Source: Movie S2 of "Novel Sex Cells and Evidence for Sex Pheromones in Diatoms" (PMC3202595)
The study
The authors grow separate male and female clones of Pseudostaurosira trainorii, an araphid pennate diatom whose vegetative cells do not move. They follow the formation and behaviour of its gametes with light microscopy, tubulin antibody staining and electron microscopy, and test whether the clones signal to each other chemically.

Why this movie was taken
It is part of the basic description of living male gametes. It shows one male gamete in a single panel, in real time. No stain or fluorescent marker is mentioned for the live imaging, so colours are those of the cell and the optics. Living cells were viewed with a 100x objective and differential interference contrast. Most gamete observations used male cells kept physically apart from females by agar; the paper does not say so for this movie specifically. The authors call the fine line leaving the cell in the first frame a thread. There is no printed clock or scale bar; the frame interval is not stated, and about half of the frames are repeats.

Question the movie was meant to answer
How do a living male gamete and its surface extensions behave over time, in shape, position and movement?

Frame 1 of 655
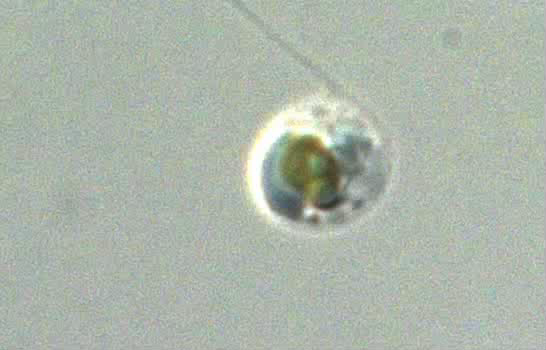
This is a single male gamete of an araphid pennate diatom, a naked cell released after meiosis from the rigid silica frustule of its parent. With no wall to impose a shape, turgor-free membrane and cortex round it up, and the frame shows a nearly smooth sphere. Its pigmented plastid lies as a lobed mass toward the middle, while the rest of the cytoplasm holds clear areas, possibly vacuole, and small refractile granules, probably lipid or other reserves. The nucleus cannot be identified with confidence.

Pennate diatoms lack flagella, and an araphid species also lacks the raphe that lets other pennates glide. A male gamete must therefore reach an immobile female by some other means, and its surface extensions are the obvious candidate: in male gametes of another araphid diatom, Tabularia, spinning and jump-like moves coincide with extrusion and retraction of pseudopodia [PMC4081721]. Here one thin, almost straight thread leaves the cell surface and runs out of the field after nearly a cell diameter, so its full length is not seen. Its straightness suggests a stiff core or tension, for instance from a distant attachment; the study's tubulin staining addresses whether microtubules support it, which this unlabelled view cannot show.

The gamete is intact, with a thread already deployed. One frame cannot reveal movement, so the movie now tests whether thread and cell body shift, turn or change shape together.

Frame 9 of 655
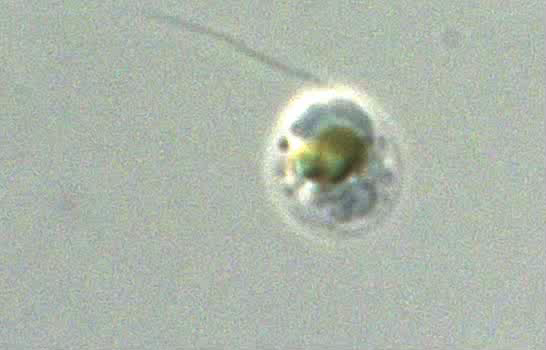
The gamete is turning. Its plastid, the clear area capping it and a dark peripheral granule all swing about a quarter turn clockwise, keeping roughly the same arrangement. That coherence fits the whole cell spinning more than contents streaming past one another, although a smooth membrane offers no mark to exclude the interior turning within the cortex. The centre shifts only slightly while nearby specks stay put, so drift of the medium is an unlikely cause.

The thread does not follow the body round. It swings the opposite way, bows gently, and its visible end now lies in the field, either a tip or the point where it leaves focus. This weakens my earlier suggestion of a taut, distant tether. Its root may lie above or below the cell, hidden by the body, or its base may move along the surface.

Opposite turning of thread and body would fit a torque between them, probably generated near the base by cytoskeletal motors, but no motor is visible here.

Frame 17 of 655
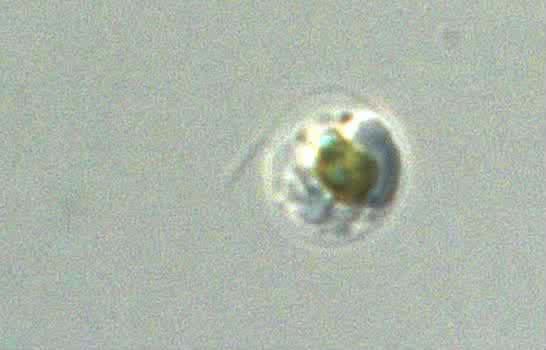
The gamete keeps turning clockwise. The plastid, clear cap and dark granule swing together through roughly another 60 to 80 degrees, while the cell's centre barely shifts, so this motion spins the cell without carrying it anywhere.

Meanwhile the thread bends round the cell. It first droops and bows over the top, then follows the rim as a faint arc with only a short end still projecting beside the body. The near part of the thread seems to move clockwise with the surface while the far part sweeps the opposite way. This revises my earlier reading: the base may be carried by the body, with the counter-turn confined to the outer thread.

A passive thread wound onto a spinning body should mainly be drawn inward, yet this end also sweeps sideways, so active bending is probable, with the body counter-rotating as viscous torques balance. The shorter exposed length fits wrapping; retraction or loss of focus could contribute.

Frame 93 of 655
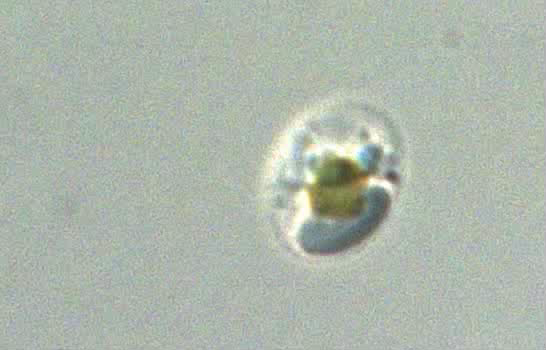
The gamete keeps spinning clockwise almost in place, but far more slowly. Its dark granule and clear cap swing only about 70 to 80 degrees over this much longer stretch, roughly a tenth of the earlier rate per frame. A cell this small in water has negligible inertia and would stop almost at once without a driving torque, so something is probably still turning it.

The slowdown coincides with loss of the projecting thread, which soon after the start no longer extends clear of the body. That fits a thread-driven spin, since a wrapped thread would have less leverage against the water. A faint arc persists along part of the rim, but it could be thread or cell margin, and retraction or loss of focus remains possible.

The turn is no longer purely in-plane: the plastid resolves into two lobes across a cleft and the cap shows a longer crescent, suggesting some tilt. The outline also becomes slightly ovoid, through tilt or deformation of the naked cell.

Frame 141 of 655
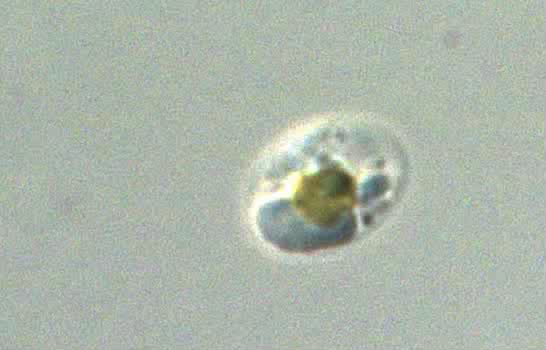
The gamete keeps turning clockwise almost in place, at about the slow rate already reached. Its clear cap and dark granule swing together by roughly 40 degrees, while the nearby speck stays put. The ovoid outline now supplies the mark the smooth sphere lacked: its long axis turns the same way by a broadly similar amount. This strengthens whole-cell rotation over contents turning inside a stationary cortex, although a naked cell could also be reshaping.

Some tilt probably accompanies the turn. The two plastid lobes come to overlap as the cleft between them fades, and the cap broadens from a crescent into a fuller compartment. A change in the vacuole-like cap or plastid themselves could contribute.

No thread projects clear of the body, yet the spin does not decay further, so a torque probably persists. It could come from a thread pressed against the cell or lying outside the focal plane, but this view identifies no source.

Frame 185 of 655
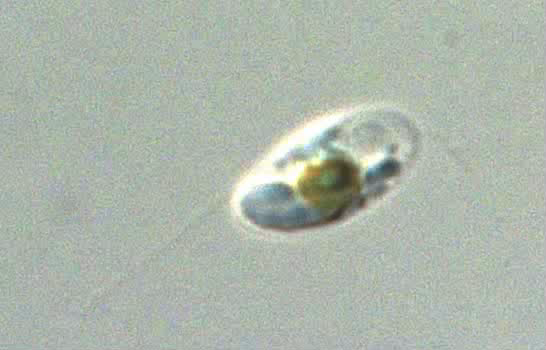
The gamete stops spinning, has a thread in view again, and changes from an ovoid into a much longer ellipse. The contents turn a little further clockwise at first, then hardly at all, and the long axis does not follow a clockwise course either. Without inertia, that means the driving torque has ended or is balanced, perhaps by the thread that now appears.

The thread first shows as a short line beside the pole bearing the clear cap, then exposes more length, nearly a cell length, while swinging clockwise toward the body's long axis. If this real-time movie runs at ordinary video rates, that takes about a second, too fast for microtubule growth to build it anew. An existing thread unwrapping or swinging into focus is more likely, which weakens retraction as the reason it vanished.

The outline lengthens by roughly a quarter while it narrows by about a fifth, and plastid, cap and granules keep their neighbours. A flattened cell rolling edge-on could explain the narrowing but not so readily the added length, so real deformation of the naked cell probably contributes most. A very faint trace beyond the opposite pole could be another extension, but is uncertain.

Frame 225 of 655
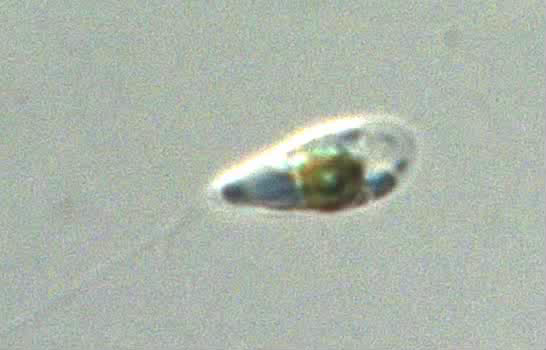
The gamete is drawing the pole beside its long thread into a taper, changing from an ellipse to a teardrop. That pole advances outward and narrows while the opposite end stays broad and the plastid hardly moves, so local deformation of the naked cell now looks more likely than edge-on tilt alone. Tension at a thread base or a reshaping cortical cytoskeleton could produce it, though a lopsided cell rolling about its long axis could contribute. A dark granule appears at the tapered tip, either pushed there or rolled into view.

The long thread exposes more length, soon running beyond the field, and swings slightly clockwise as the body's axis turns about 10 degrees.

The faint trace at the opposite pole is probably a second extension: it briefly shows as a hook, then a straighter line, and fades, probably leaving focus. A short line also forks off beside the long thread's base. Earlier notes that followed "the thread" as one structure may therefore have mixed several.

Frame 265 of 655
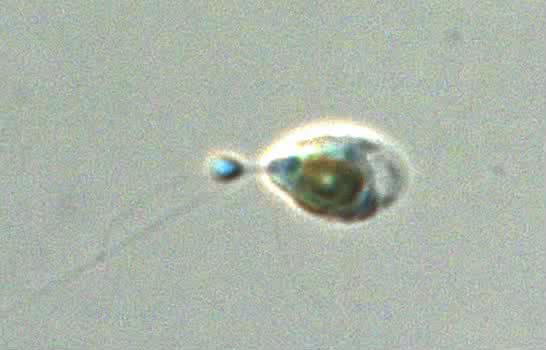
The gamete is pinching its tapered pole into a small bead, leaving it joined to the body by a fine neck. The taper narrows gradually at first, then constricts abruptly behind the dark granule, and the neck persists afterward. The bead stays nearly where the tip was while the body behind it draws back and rounds up, squeezing the clear cap against an almost stationary plastid. Rolling cannot make such a neck, so this is real deformation of the naked cell.

Surface and cortical tension probably drive the rounding and could bead a thin cytoplasmic extension around a trapped granule; an active constriction is also possible. The bead has not separated.

The long thread points toward the neck or beneath the bead rather than clearly into its tip, so my suggestion that thread tension drew out the taper is weaker. A second, curved thread now meets or crosses it farther out than the earlier fork, suggesting that the extensions slide or bend independently.

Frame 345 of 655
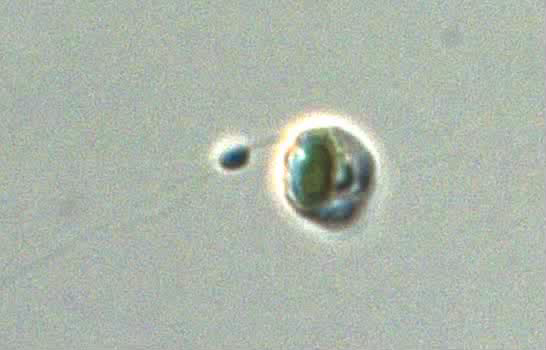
The gamete is rounding up and turning again while the bead stays tethered outside. The taper collapses into the body, leaving a nearly round cell, as expected when cortical tension pulls in a wall-less surface. The tether thins to a fine strand and lengthens modestly as the body recedes, but does not break. Its attachment, the dark granule beside it and a granule on the opposite side all swing clockwise. The plastid changes from a broad face to a narrow ellipse beside a second lobe, and the clear cap disappears, so the body is probably also rolling out of plane; end-on viewing may add to the apparent rounding.

The long thread soon lines up with bead and strand. That weakens my earlier view that it passed beneath the bead: the bead is probably cytoplasm carried on a thread, with the strand as its base. The bead shifts only slightly while the body turns, suggesting a flexible or swivelling connection. The curved thread that crossed it is drawn in alongside and can no longer be told apart. The long thread stays traceable throughout in a nearly constant direction, so the torque that turns the body barely moves its outer part.

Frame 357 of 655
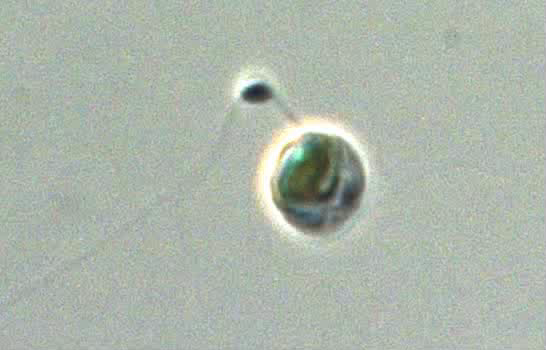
The gamete is swinging its bead and the inner part of its thread around itself, with the movement speeding up. The bead sweeps clockwise by about 45 degrees, while the strand's attachment and the body's contents turn somewhat less, roughly 20 to 35 degrees. The strand, which had trailed behind its attachment, becomes more radial. So body rotation probably drags the bead along, with the strand straightening or actively bending to supply the rest.

The long thread bends sharply toward the bead: its inner part follows, while the distant part hardly moves. This strengthens the reading that bead and strand lie on the thread, and suggests that the drive acts near its base, with water drag or an unseen attachment holding the far end.

The body shifts slightly, roughly opposite to the bead, while the nearby speck stays put, as expected if cell and thread push against each other. Its outline also loses a remaining bulge, continuing the rounding.

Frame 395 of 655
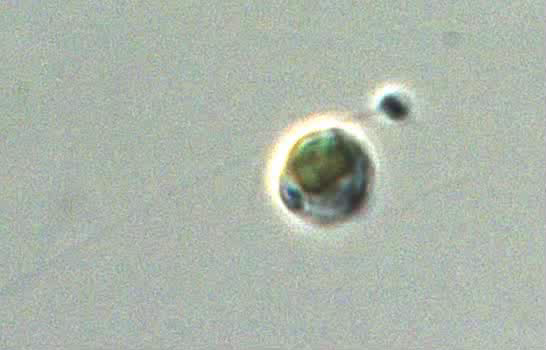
The gamete swings its bead across the top of the body by nearly 80 degrees clockwise, quickly at first and then almost to a halt. A dark peripheral granule and the strand's attachment turn only about 45 to 55 degrees, so rotation of the body explains roughly half of the sweep. The strand also passes from trailing to radial and then leans ahead of its attachment. A bead passively dragged through water should lag, so the strand probably bends actively near its base, although elastic recoil or torque from an unseen extension remains possible.

The long thread, at first bent up to the bead, straightens while its outer part hardly moves. Where it meets the bead's strand slips inward, from the bead to the middle of the strand, then to the strand's root, and the thread finally points at the body's margin well away from it. Two separate extensions sweeping past one another would look like this, which weakens my reading that the bead sits on that thread; a junction sliding along a shared membrane cannot be excluded.

The plastid opens from a narrow ellipse into a broad face, so the body is probably rolling out of plane as well. The bead stays tethered throughout.

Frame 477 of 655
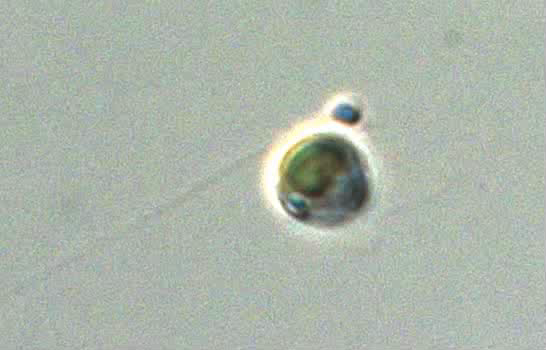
The gamete reverses its swing. Its bead moves back counterclockwise by roughly 25 degrees and then nearly stops, while the peripheral granule turns the same way by only about 10 degrees, so bending of the tether probably supplies much of the movement. The decelerating return would fit elastic recoil of a strand that had leaned ahead of its attachment, though active bending in the opposite direction is also possible.

The bead also comes nearly to the cell surface, and the strand can no longer be seen. Recoil alone need not bring it closer; retraction or folding could, but the bead passes in and out of focus, so tilting of the strand out of plane is a strong alternative.

The long thread barely moves and comes into better focus. Extended, it would skim the body toward the bead, so my suggestion that they are separate remains unproven. Opposite it, a faint second extension flexes repeatedly: its outer part kinks into a hook, straightens, arches over and straightens again while its inner part keeps much the same place. The body turns far too little to cause this, so the extension probably bends by itself, although drifting through the focal plane could add to the change.

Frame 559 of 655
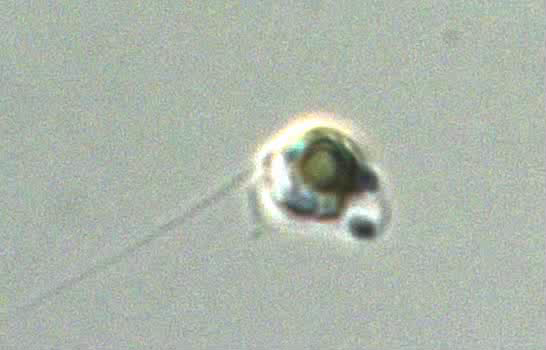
The gamete resumes clockwise turning, abruptly after a lull. Its bead first creeps back counterclockwise by another 10 degrees, then swings clockwise through about 120 degrees, fastest near the start and slowing toward the end. The body turns by some 80 to 100 degrees, so it accounts for most of the sweep and bending of the tether probably adds the rest. The bead also moves out from the surface and later settles back against it, favouring tilting or folding over lasting retraction.

A fine filament now projects beyond the bead, trails behind it and curls around it. That is how a flexible outer segment dragged through water should behave, so the drive probably lies nearer the base. The long thread stays on the opposite side and barely turns, so the bead most likely sits on a separate extension, contrary to my earlier reading. Its near-constant direction suggests a swivelling or sliding base.

The hooked extension is probably carried round too, since a filament with a granule at its tip next sweeps beneath the body. A short stub, also tipped with a granule, rides along the opposite margin and shortens until it meets the surface, where a dark bulge then stands beside the plastid. So at least four projections show at once, and the bulge may be the stub drawn in, though rolling of the body, which narrows the plastid and opens a clear area, could also bring it into view.

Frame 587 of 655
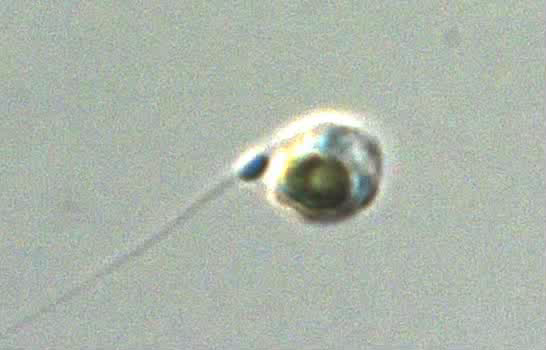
The gamete speeds up its clockwise spin, and the body now carries the bead with it. The bead sweeps about 130 degrees, a third of that in the last few frames. For most of the sweep, the bead and the dark bulge beside the plastid turn by similar amounts, roughly 80 degrees, so little extra bending of the tether is needed. At the end the bead moves outward from the surface and appears joined to it by a short taper, through tether straightening or a change in viewing angle.

The short filament beneath the body also travels round with it, passing the root of the long thread and crossing the top before disappearing. The long thread barely turns, supporting a swivelling or sliding base, or contact at another depth.

The bead finishes where that thread meets the cell, and the two look continuous. This revives the idea that they share one extension, which I had called unlikely, although overlap in projection could look the same.

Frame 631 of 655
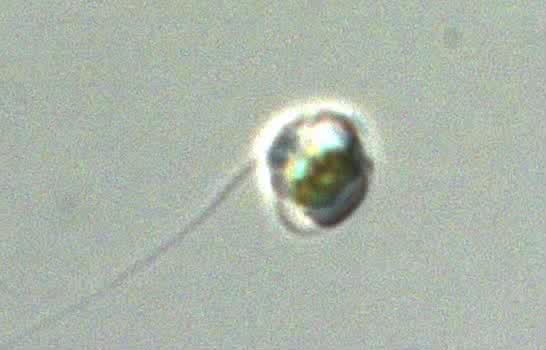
The gamete spins ever faster, turning beneath its extension before drawing the bead back in. Its granule-filled clear region passes from the upper right through the bottom to the left, roughly two thirds of a turn clockwise, yet the long thread changes direction by only a degree or two, and the bead shifts by some 30 degrees while it remains distinct. If the bead were fixed to the rotating surface it would have been carried round. So bead and thread are now probably one extension with a sliding or swivelling base, and my view that they were separate looks wrong. Motors linking the thread's base to the cortex could drive such slip, unseen here.

The bead first stretches along the margin, then meets the body, forms a pointed corner and disappears as the outline rounds. Surface tension or shortening of the tether probably merges it with the cell, though overlap is possible; a dark granule just inside the corner favours merging. The spin quickens about threefold from before to after this, perhaps because the bulky bead no longer drags or because the thread pulls harder. The thread remains and bends gently near the cell. A clear blister on the opposite margin travels round with the body, so it is part of the rotating surface.

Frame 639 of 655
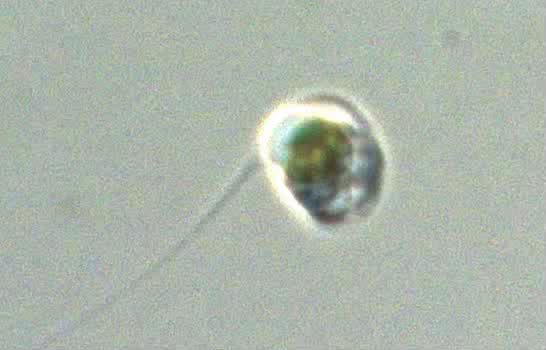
The gamete now spins at its fastest pace so far, turning clockwise by roughly 130 to 150 degrees within eight frames. Its dark peripheral patch, bright clear area and marginal blister all travel round, so the surface is probably turning with the contents. The thread keeps almost the same direction, swinging only a few degrees the other way as it straightens. The blister sweeps past the thread's apparent root without dragging it along, which strengthens a sliding or swivelling base. A base hidden above or below the body, near the rotation axis, could look similar.

Such opposite motion fits cortical motors driving the cell against a long thread that water drag holds back, though no motor is visible.

The body also lengthens from nearly round to ovoid, and its long axis then turns clockwise. A flattened cell rolling into side view could explain this, but cortical deformation may contribute. The bead does not reappear, consistent with its having merged.

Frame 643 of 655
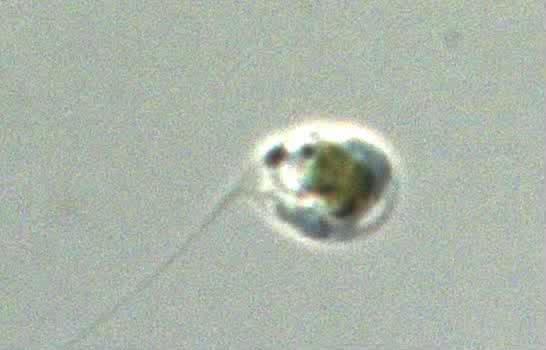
The gamete keeps spinning at or near its fastest pace, turning clockwise by about 120 degrees in four frames. Its dark granule rides on the narrower pole from the bottom of the cell past the thread's root to the far side, while the marginal blister travels round with it. The body's long axis turns by a similar amount, favouring a shape carried round by the whole cell over the rolling proposed last time, although the rearranged grey lobes suggest some tilt too.

The outer thread keeps nearly the same direction, again fitting a sliding or swivelling base. That base now looks less free than I implied: the inner end bends, and two faint lines span a small clear gap to the body. Membrane drawn into a tent by resistance at the base is probable, but two overlapping filaments could look similar. The body also shifts slightly while the nearby speck stays put, so thread and cell probably push on each other off-centre.

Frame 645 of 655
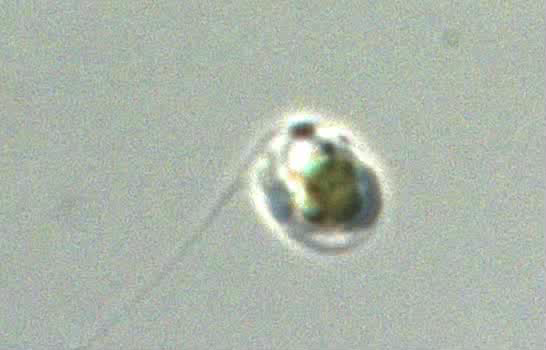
The gamete keeps spinning fast, about 45 degrees clockwise in two frames, and now appears to carry its thread's root along. The dark granule, marginal blister and flanking lobes keep their arrangement as they swing, and the body's long axis turns by a similar amount, so little reshaping or tilt is needed.

The thread's inner segment is drawn clockwise into a smooth arc beside the margin, reaching toward the granule-bearing pole, while the outer part swings only a few degrees the other way. A base fixed to the surface would bend the thread like this, much as in the early wrapping. So my freely sliding or swivelling base is weakened: slip may be intermittent, or the base may be gripped for part of each turn. Overlap at another depth remains possible.

The tent-like gap is no longer distinct. One of its lines may have been the thread itself, already curving toward this pole. Drawn-out membrane remains a fair alternative, since in the study's companion movie another male gamete's surface is pulled into a point at the thread's root.

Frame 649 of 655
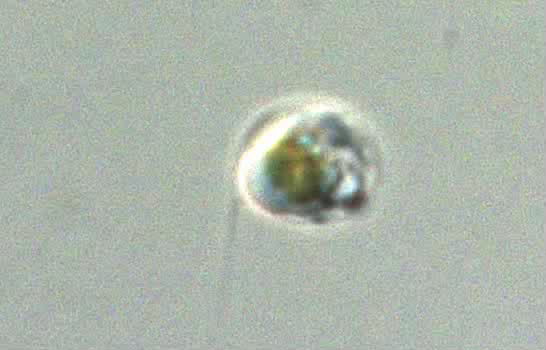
The gamete makes its sharpest turn so far, about 145 degrees clockwise, most of it in one abrupt step. Its dark granule, grey lobes and marginal blister all move through similar angles, as expected if the cell turns almost as a rigid body.

The thread swings the opposite way by roughly 35 degrees, also mostly during that step, so the two movements are probably coupled as action and reaction. Its visible root stays on the same side of the cell, shifting slightly against the rotation, while the granule-bearing pole it had curved toward sweeps away. My reading that the surface had gripped the base is therefore weakened; slip or swivelling fits better again, perhaps after a brief hold that stored bend in the thread and was then released. A base hidden above or below the body remains possible.

The cell also shifts by a small fraction of its diameter, roughly away from the thread's sweep, while the nearby speck stays put. The thread fades, probably leaving focus.

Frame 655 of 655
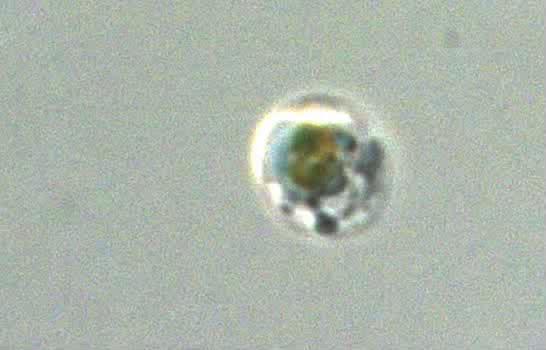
The gamete turns another 45 to 50 degrees clockwise, most of it at once, and then slows almost to a halt. Its dark granule, grey lobe and marginal blister move through similar angles, so the whole cell is probably still turning as one. With negligible inertia, slowing means that the driving torque has dropped, although repeated frames make the exact pace uncertain.

The thread is no longer visible, so its part in the slowdown cannot be tested. Loss of focus is likelier than retraction, since it was already fading and long threads have reappeared before. The cell shifts by about a tenth of its diameter away from where the thread was last seen, while the speck stays put, as a push from the thread might produce. The outline rounds and clear spaces open among the granules, through tilt or cortical relaxation.

Over the movie, the gamete spins intermittently with little net travel, while its extensions bend, swing and change length in view. Thread-driven motion remains the best explanation, but its motor is unseen.

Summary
The gamete is a naked cell that lacks flagella. It turns and reshapes while bearing at least one long, flexible thread, whose interaction with the cell surface probably supplies the torque. No clock is shown, so times are frame numbers.

In frames 1–17 the gamete spins clockwise while its thread swings the opposite way and bends around it. By frame 93 the spin has slowed and no thread projects; the spin stops by about frame 157, as a thread comes back into view. By frame 185 the body is elliptical. By frame 225 it is a teardrop, and by frame 265 it has pinched out a granule-bearing bead. It has rounded up by frame 345, and the tethered bead then swings with and ahead of the body through frame 395. A partial reversal lasts to about frame 501. Clockwise spinning then resumes abruptly, slows briefly, and accelerates from about frame 567; the bead apparently merges back by about 621. The fastest turns come in frames 631–649, while the outer thread holds nearly its direction or counter-swings. By frame 655 the spin has almost stopped and no thread is visible. In all, the cell makes roughly three and a half net turns clockwise.

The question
The movie answers partly. It shows clearly that this male gamete changes shape (sphere in frame 1, ellipse in 185, necked cell in 265, rounded again by 345), spins intermittently and mostly clockwise, and ends almost where it began. Its extensions bend, swing and vary in visible length (frames 9–17, 185–225, 345–395); one flexes repeatedly while the body barely turns (401–489), and at least four projections show at once near frames 529–541. The thread can hold or reverse direction while the body turns (631–649).

It does not settle how many extensions there are in total, whether they grow or retract rather than leave focus, how their bases attach, or what drives them. One cell, without females or a known frame interval, cannot show directed travel or true speed.

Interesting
First, the body spins past a thread that keeps nearly its direction (frames 559–649), with one apparent brief hold (645). A male gamete in the study's companion movie does the same, its surface drawn to a point at the thread's root. Motors may let the base slip along or swivel in the cortex. I am fairly confident of the relative motion but not of the mechanism. Fast three-dimensional imaging of surface beads and a labelled thread, with microtubule or motor inhibitors, could test it.

Second, the gamete pinches out a granule-bearing bead, keeps it tethered and apparently reabsorbs it (frames 225–631). This could be tension-driven beading of a cytoplasmic extension, or failed shedding of cytoplasm. Formation is clear; merging is only probable. Membrane and cytoplasmic dyes would test continuity, and actin inhibitors the role of the cortex.

Third, rotation is almost always clockwise, with one modest reversal (395–501). The companion gamete also turns clockwise, for about five turns. This could reflect a chiral drive or merely where the thread sits. My confidence is low from two cells. Scoring many free gametes from a known viewing side, with thread position recorded, would distinguish these.

